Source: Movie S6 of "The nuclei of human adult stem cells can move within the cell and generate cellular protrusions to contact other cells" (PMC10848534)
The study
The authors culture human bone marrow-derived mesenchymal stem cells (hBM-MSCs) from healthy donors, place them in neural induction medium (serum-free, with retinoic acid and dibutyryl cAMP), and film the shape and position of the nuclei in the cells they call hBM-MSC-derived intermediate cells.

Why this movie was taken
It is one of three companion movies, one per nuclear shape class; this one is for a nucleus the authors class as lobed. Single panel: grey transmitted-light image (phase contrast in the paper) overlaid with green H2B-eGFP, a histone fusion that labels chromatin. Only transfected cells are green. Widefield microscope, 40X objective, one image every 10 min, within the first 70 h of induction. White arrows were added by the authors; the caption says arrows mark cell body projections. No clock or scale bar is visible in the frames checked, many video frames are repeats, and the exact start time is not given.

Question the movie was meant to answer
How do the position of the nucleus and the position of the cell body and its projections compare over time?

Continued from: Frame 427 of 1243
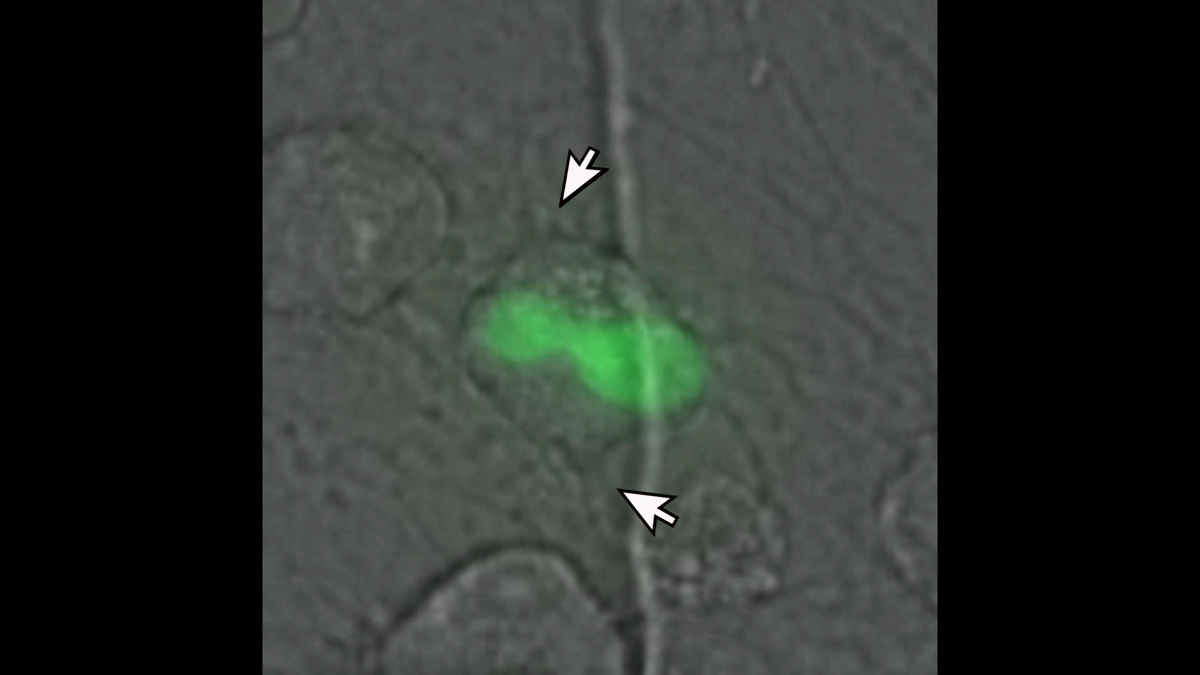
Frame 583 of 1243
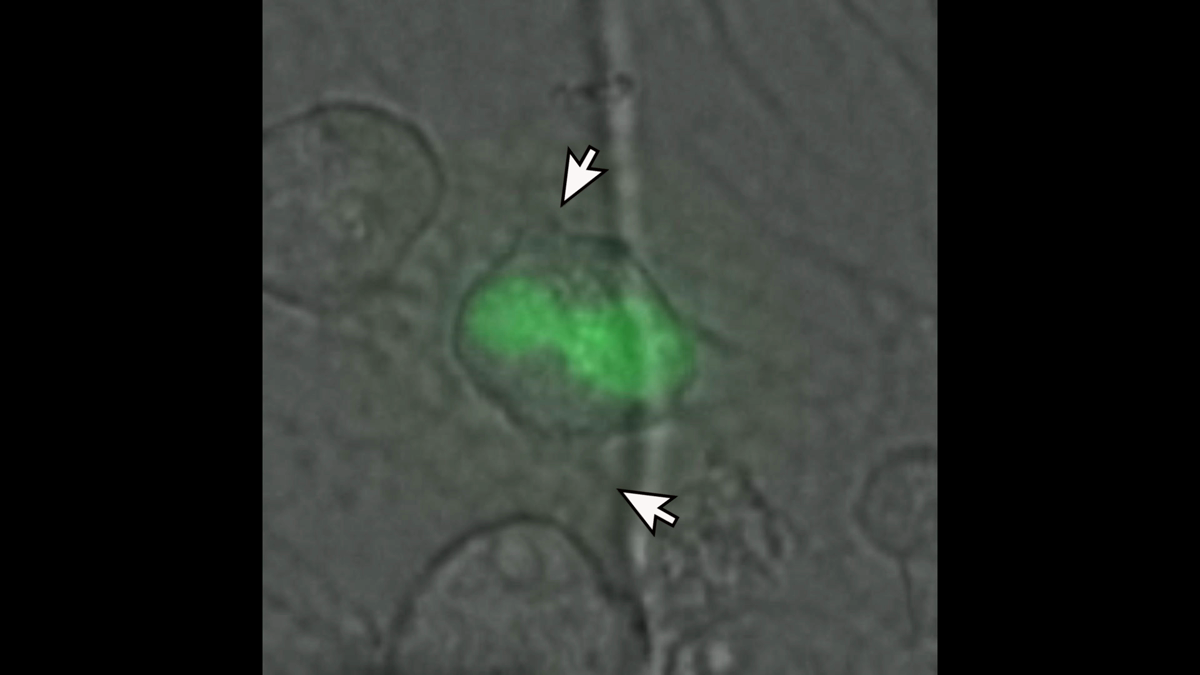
The cell rocks its nucleus back and forth, then draws it inward. The large lobe first swings toward the first projection, then reverses and turns back toward the second, ending near its starting angle with only a slight final rebound. The smaller lobe shifts modestly, mostly the opposite way during the return. Fluctuating or competing forces fit this better than sustained one-way torque, though motors and cortical tension remain inseparable.

The body bulges around the large lobe during its excursion. As the lobe swings back, the margin beside it draws into a tapered shoulder; then both lobes move inward together by about a fifth of the nucleus's length and the body rounds into a broad oval. The nucleus regains part of that distance by the end. Because both lobes shift alike, a contracting cortex pushing the whole nucleus fits this phase better than torque. The nucleus still lies across the line joining the projections.

The waist persists through the swing, again favouring an intrinsic fold. H2B-eGFP brightness merely flickers with focus. The large lobe looks granular, but similar granules run on into the cytoplasm outside it, so they are probably organelles lying over the nucleus rather than chromatin foci. A faint thread beside that lobe may be a new projection or a retraction fibre.

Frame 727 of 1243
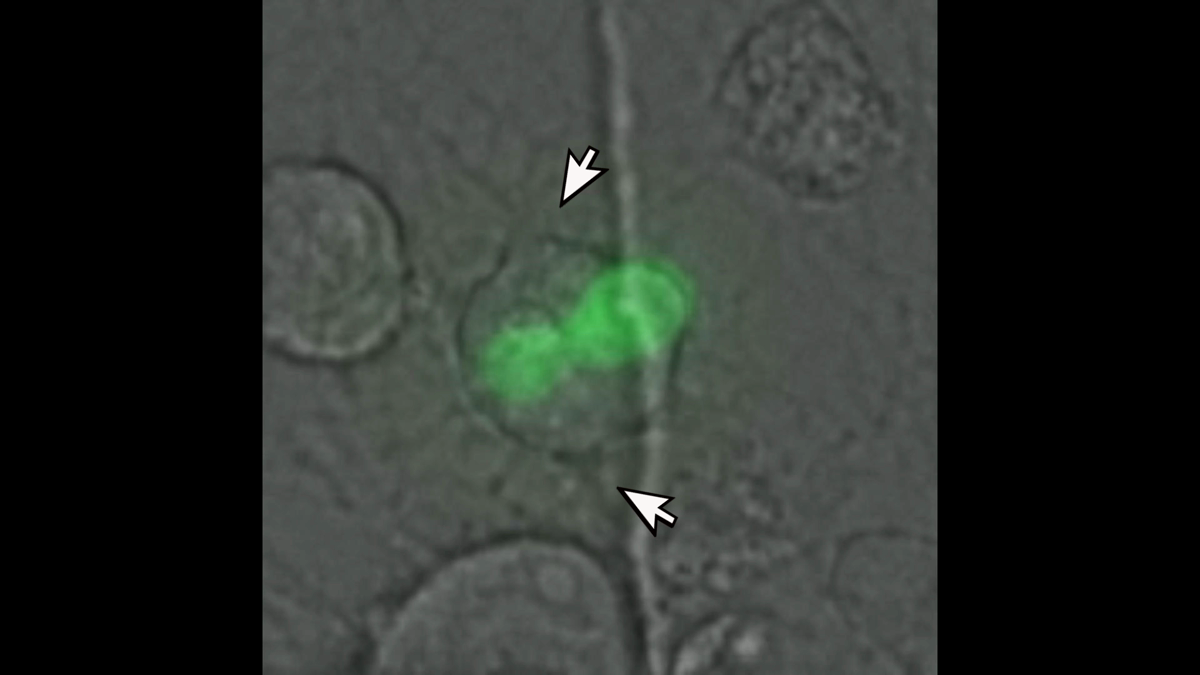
The cell turns its nucleus again, now carrying the large lobe toward the first projection in two bursts separated by a long pause with slight backward drift. The smaller lobe moves toward the second projection's side, so the pivot stays near the waist. This stop-and-go turning, with both lobes moving oppositely inside a body that hardly travels, fits intermittent torque, perhaps from microtubule motors, though shifting cortical tension could contribute.

Granular cytoplasm first gathers in the notch of the waist facing the first projection, then spreads across the waist during the pause and ends on both sides of it. In some other lobed cells the centrosome sits among the nuclear lobes (PMC516025); a similar cluster here could shape the waist or help turn the nucleus, but it is unlabelled and does not stay in one notch.

The body extends modestly toward the second projection, and late on its outline opens and flares near the first, possibly a projection's base. The large lobe instead presses into the margin beside that opening, so the nucleus does not enter it.

The large lobe's graininess vanishes early, as the granules collect in the notch, which again points to overlying organelles rather than chromatin foci. The thread beside it also vanishes and was transient.

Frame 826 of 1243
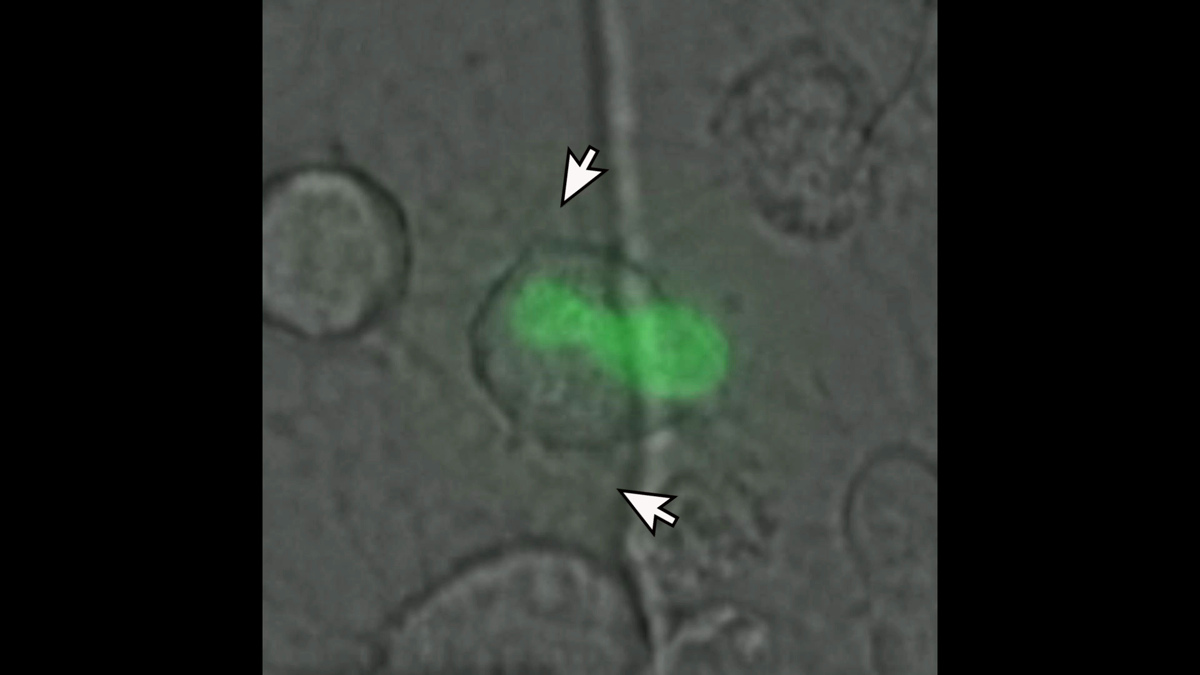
The cell has reversed its nuclear turn, carrying the large lobe away from the first projection and toward the second's side. Most of the motion comes in an early swing and a late turn, separated by a partial rebound. The smaller lobe moves oppositely, toward the first projection, so the nucleus again pivots near its waist, consistent with fluctuating torque from motors or cortical tension.

The flare near the first projection closes early, so it was probably transient ruffling or retraction rather than a projection's base. The margin near the second tapers, rounds up, then tapers again before becoming blunt. The nucleus does not enter that taper; instead the large lobe distends the adjacent margin and ends in a bulge beyond the main body.

H2B-eGFP remains continuous through the waist. Midway dimming coincides with defocus, so chromatin loss is unlikely. Granular cytoplasm appears on both sides of the waist during the rebound, so a perinuclear structure could still maintain the indentation, but a cluster confined to one notch now looks less likely.

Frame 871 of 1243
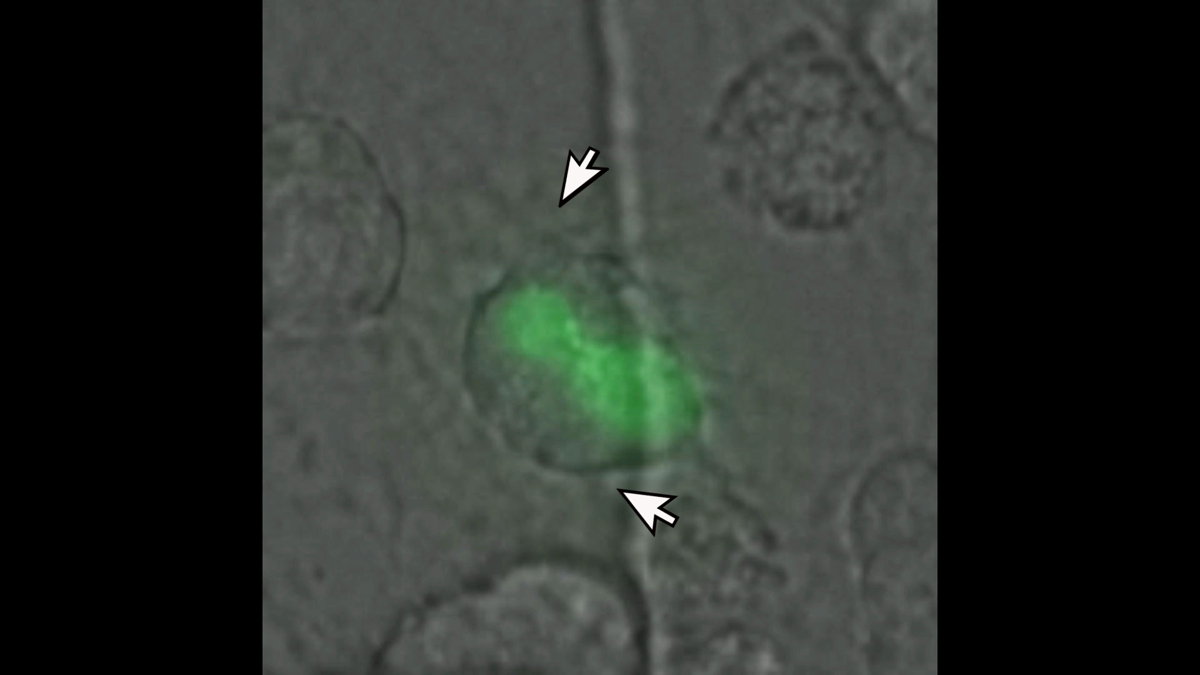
The cell keeps turning its nucleus the same way, bringing the large lobe farther toward the second projection in two small steps with a pause between. The smaller lobe first edges toward the first projection, then settles back as nucleus and body both shift slightly toward the second. Rotation and a small joint displacement therefore overlap here, which suggests the body carries or pushes the nucleus while a separate torque turns it, though neither force is labelled.

Early on, the bulge around the large lobe is taken into a smooth oval outline, and granular cytoplasm appears on the flank the lobe leaves. The margin near the second projection then advances and ends rounded. The body now lies roughly parallel to the nucleus, but the lobe presses beside that margin rather than entering a projection.

The waist persists after the bulge disappears, again favouring an intrinsic fold. H2B-eGFP's late dimming and blurring are probably focus. A neighbour's bleb-like cap forms, then merges into a broader outline, so cortical remodelling is not unique to this cell.

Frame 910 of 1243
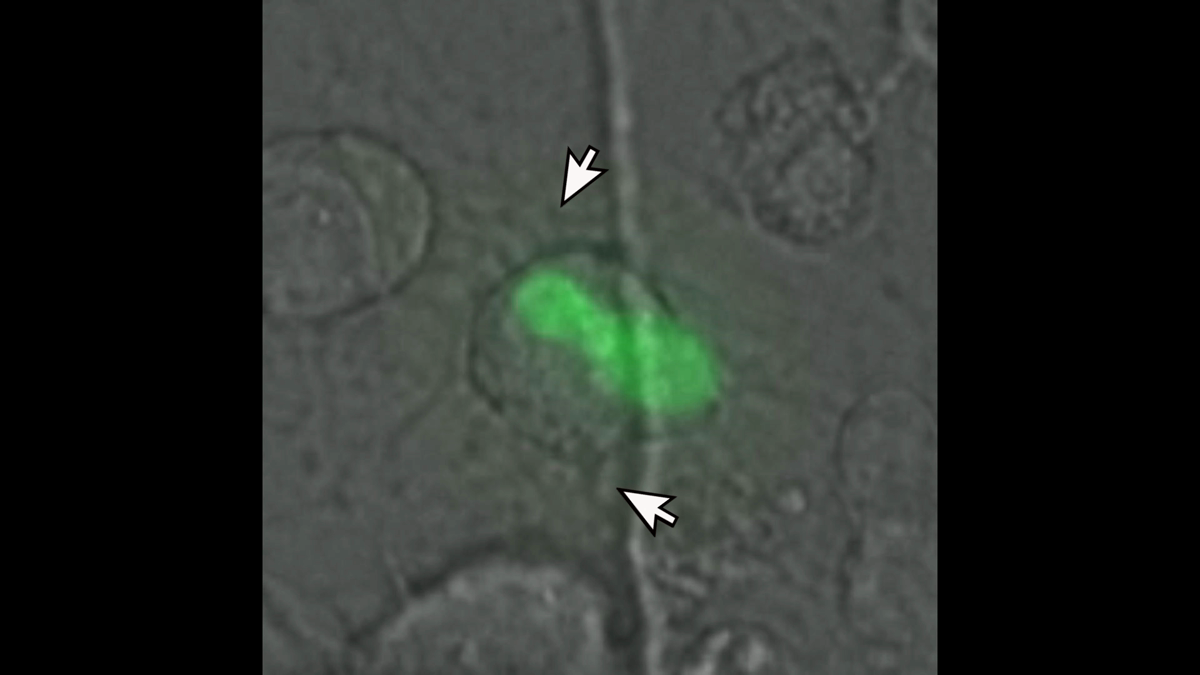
The cell has stopped turning its large lobe toward the second projection. The nucleus rotates slightly back early on, then mostly holds its angle, again lying across the line joining the projections, so the parallel arrangement I noted was passing.

As the nucleus shifts toward one flank, granular cytoplasm collects in a broad pocket on the other. The large lobe pushes outward until the cell margin wraps tightly around its tip, then eases back slightly. Meanwhile the bridge between the lobes looks longer and slimmer, and H2B-eGFP stays continuous through it. The nucleus may be stretched as the lobe is pushed out, or simply less tilted; a rim of cortex yielding to pressure or motor pulling would both fit.

The margin near the second projection forms a small point, rounds, points again and rounds once more, while the nucleus barely responds. Local protrusion or adhesion there is thus only loosely coupled to nuclear position. Its final faint outline may be focus or thinning. A neighbour's bleb-like cap also re-forms, supporting recurrent cortical remodelling.

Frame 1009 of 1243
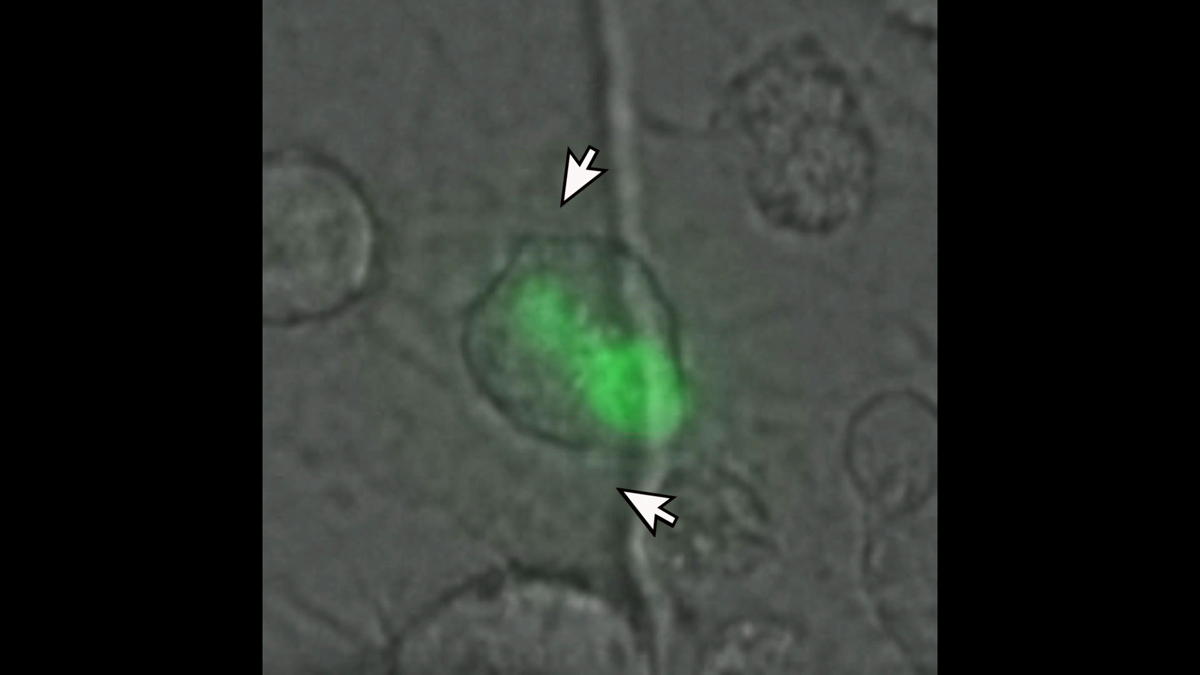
The cell resumes turning its large nuclear lobe toward the second projection, but only after a detour. The lobe first rocks slightly, then swings outward and away from that projection, before reversing and turning inward through the second half. The smaller lobe barely moves, so the pivot sits near it this time, unlike the mid-nuclear pivot of recent swings.

During the outward swing, the body draws out a tapered point, apparently continued by a fine process, toward the second projection. That point is then lost, the margin rounds, and the large lobe turns toward it. The nucleus therefore approaches this site as the projection retracts, not as it extends. Retraction may pull cytoplasm and nucleus inward together, as the lobe's bulge is also largely taken back into the body, though motor torque remains possible.

H2B-eGFP dims and blurs in the smaller lobe while the large one becomes compact and bright, consistent with the nucleus tilting out of the focal plane. The shorter bridge supports tilt over lasting stretch for its earlier elongation.

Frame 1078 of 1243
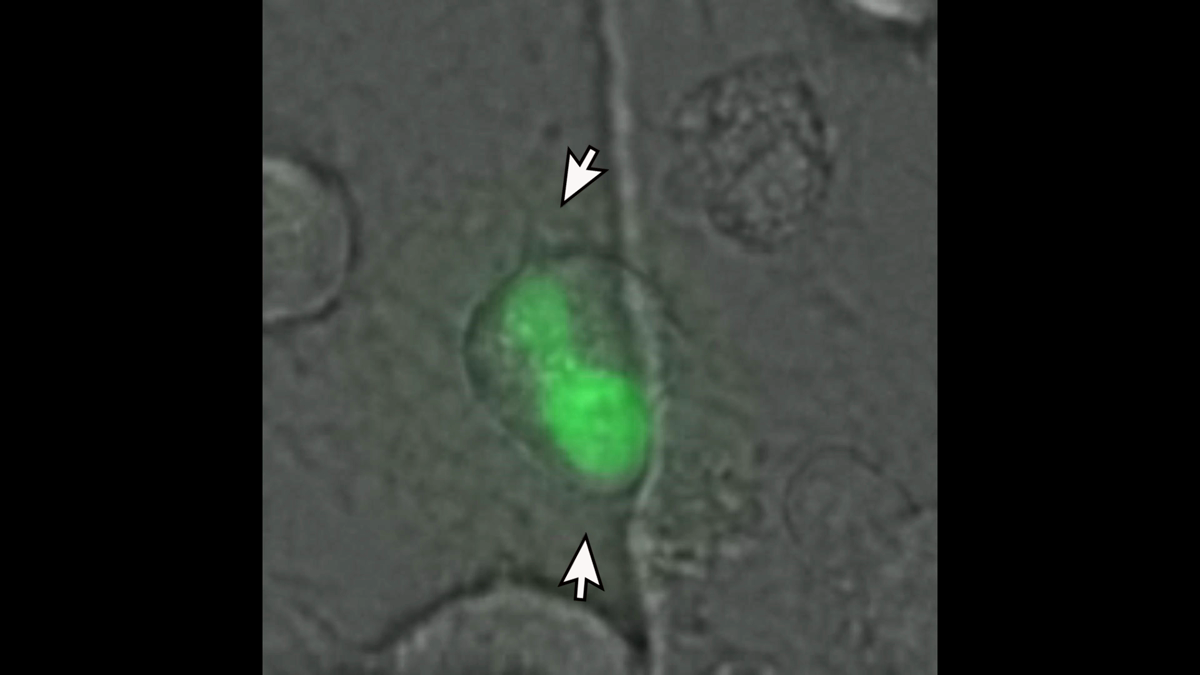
The cell carries its large nuclear lobe farther toward the second projection, and this time the body lengthens with it. The lobe works its way round through repeated swings, each partly undone, and the largest reversal comes just before the end; the net turn is about 20°. The smaller lobe stays close to the first projection's end of the body and again acts as the pivot.

The margin near the second projection starts broad and faint, then narrows and wraps tightly around the large lobe. The authors' arrow moves first along that flank, then to the lobe's tip, so the marked site itself shifts. Nucleus and body end nearly parallel, with one lobe toward each projection. The lobe therefore fills this tapering end, unlike its approach to a retracting margin last time. Either the lobe is pushing out a soft cortex, or the flanks are squeezing it into the end; motor pulling could also contribute. The ratchet-like progress suggests fluctuating forces with a bias rather than one steady pull.

Granular cytoplasm now lies on both sides of the waist. H2B-eGFP dims and recovers along with focus, and the waist persists. Given the earlier reversals, this alignment may not last.

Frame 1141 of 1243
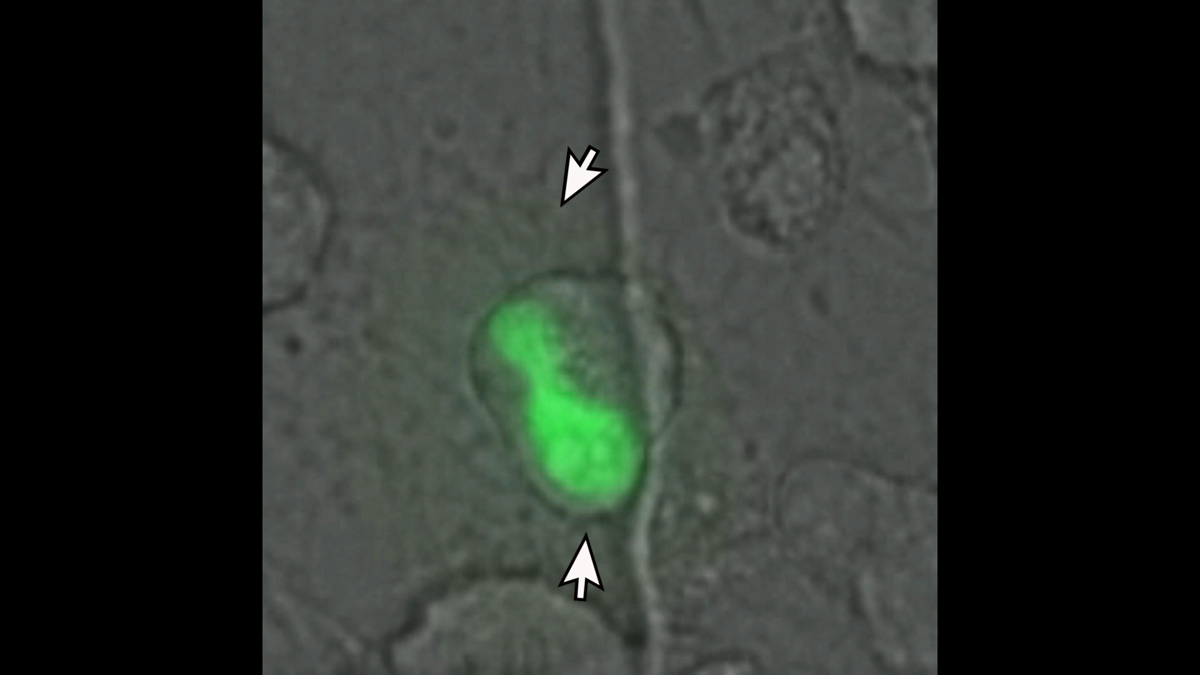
The cell now holds its nucleus in place rather than turning it. The large lobe still fills the end near the second projection, and the nucleus rocks slightly one way and back with almost no net turn, so the alignment I expected to be brief has lasted this interval. Late on, body and nucleus shift together a little toward the second projection while the margin near the first draws back, which suggests the body carries the nucleus.

The body is less settled. The flank beside the waist swells into a broad, angular bulge, then rounds and draws in again, while the large lobe stays snug in its narrower end. That end may wedge the lobe and limit turning, or the motor and cortical forces may simply balance for now.

Granular cytoplasm fills the notch of the waist again, so a perinuclear structure there remains plausible. H2B-eGFP dims in the smaller lobe, then returns sharp and compact with a slim, continuous bridge, probably through tilt or focus.

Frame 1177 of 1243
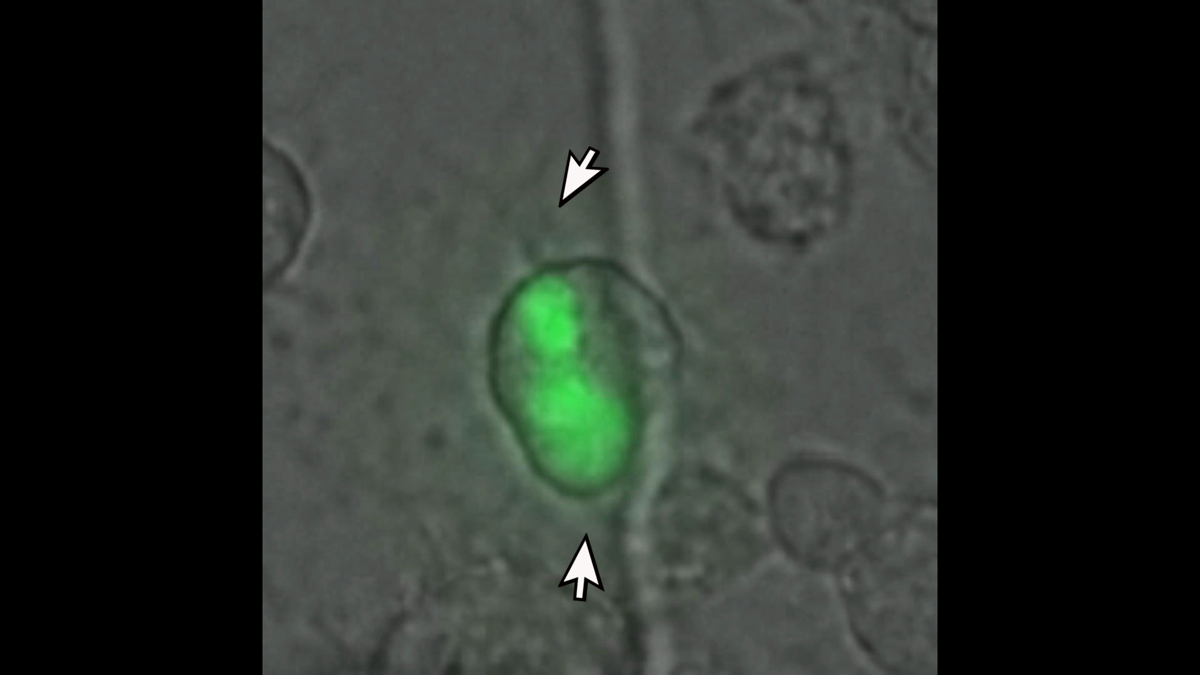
The cell keeps its large nuclear lobe lodged in the narrow end near the second projection, while the smaller lobe does most of the moving. The smaller lobe swings toward the first projection and presses near the margin, drifts back toward its starting flank, then returns. The pivot therefore lies in the large lobe this time. This supports my idea that the tapered end wedges that lobe, and argues against a permanent tether on the smaller one.

The body tightens from a broad, angular shape to a smoother oval and shifts slightly toward the first projection, its opposite end drawing back with the large lobe. Cortical tension could carry both together, but the rocking needs an extra, fluctuating force, from motors or uneven contraction. Neither projection visibly lengthens, so this swing follows no clear outgrowth.

Granular cytoplasm stays beside the waist throughout, still compatible with a perinuclear structure there. The H2B-eGFP bridge dims but persists; neighbouring cells' outlines change at the same moment, so focus is the likeliest cause.

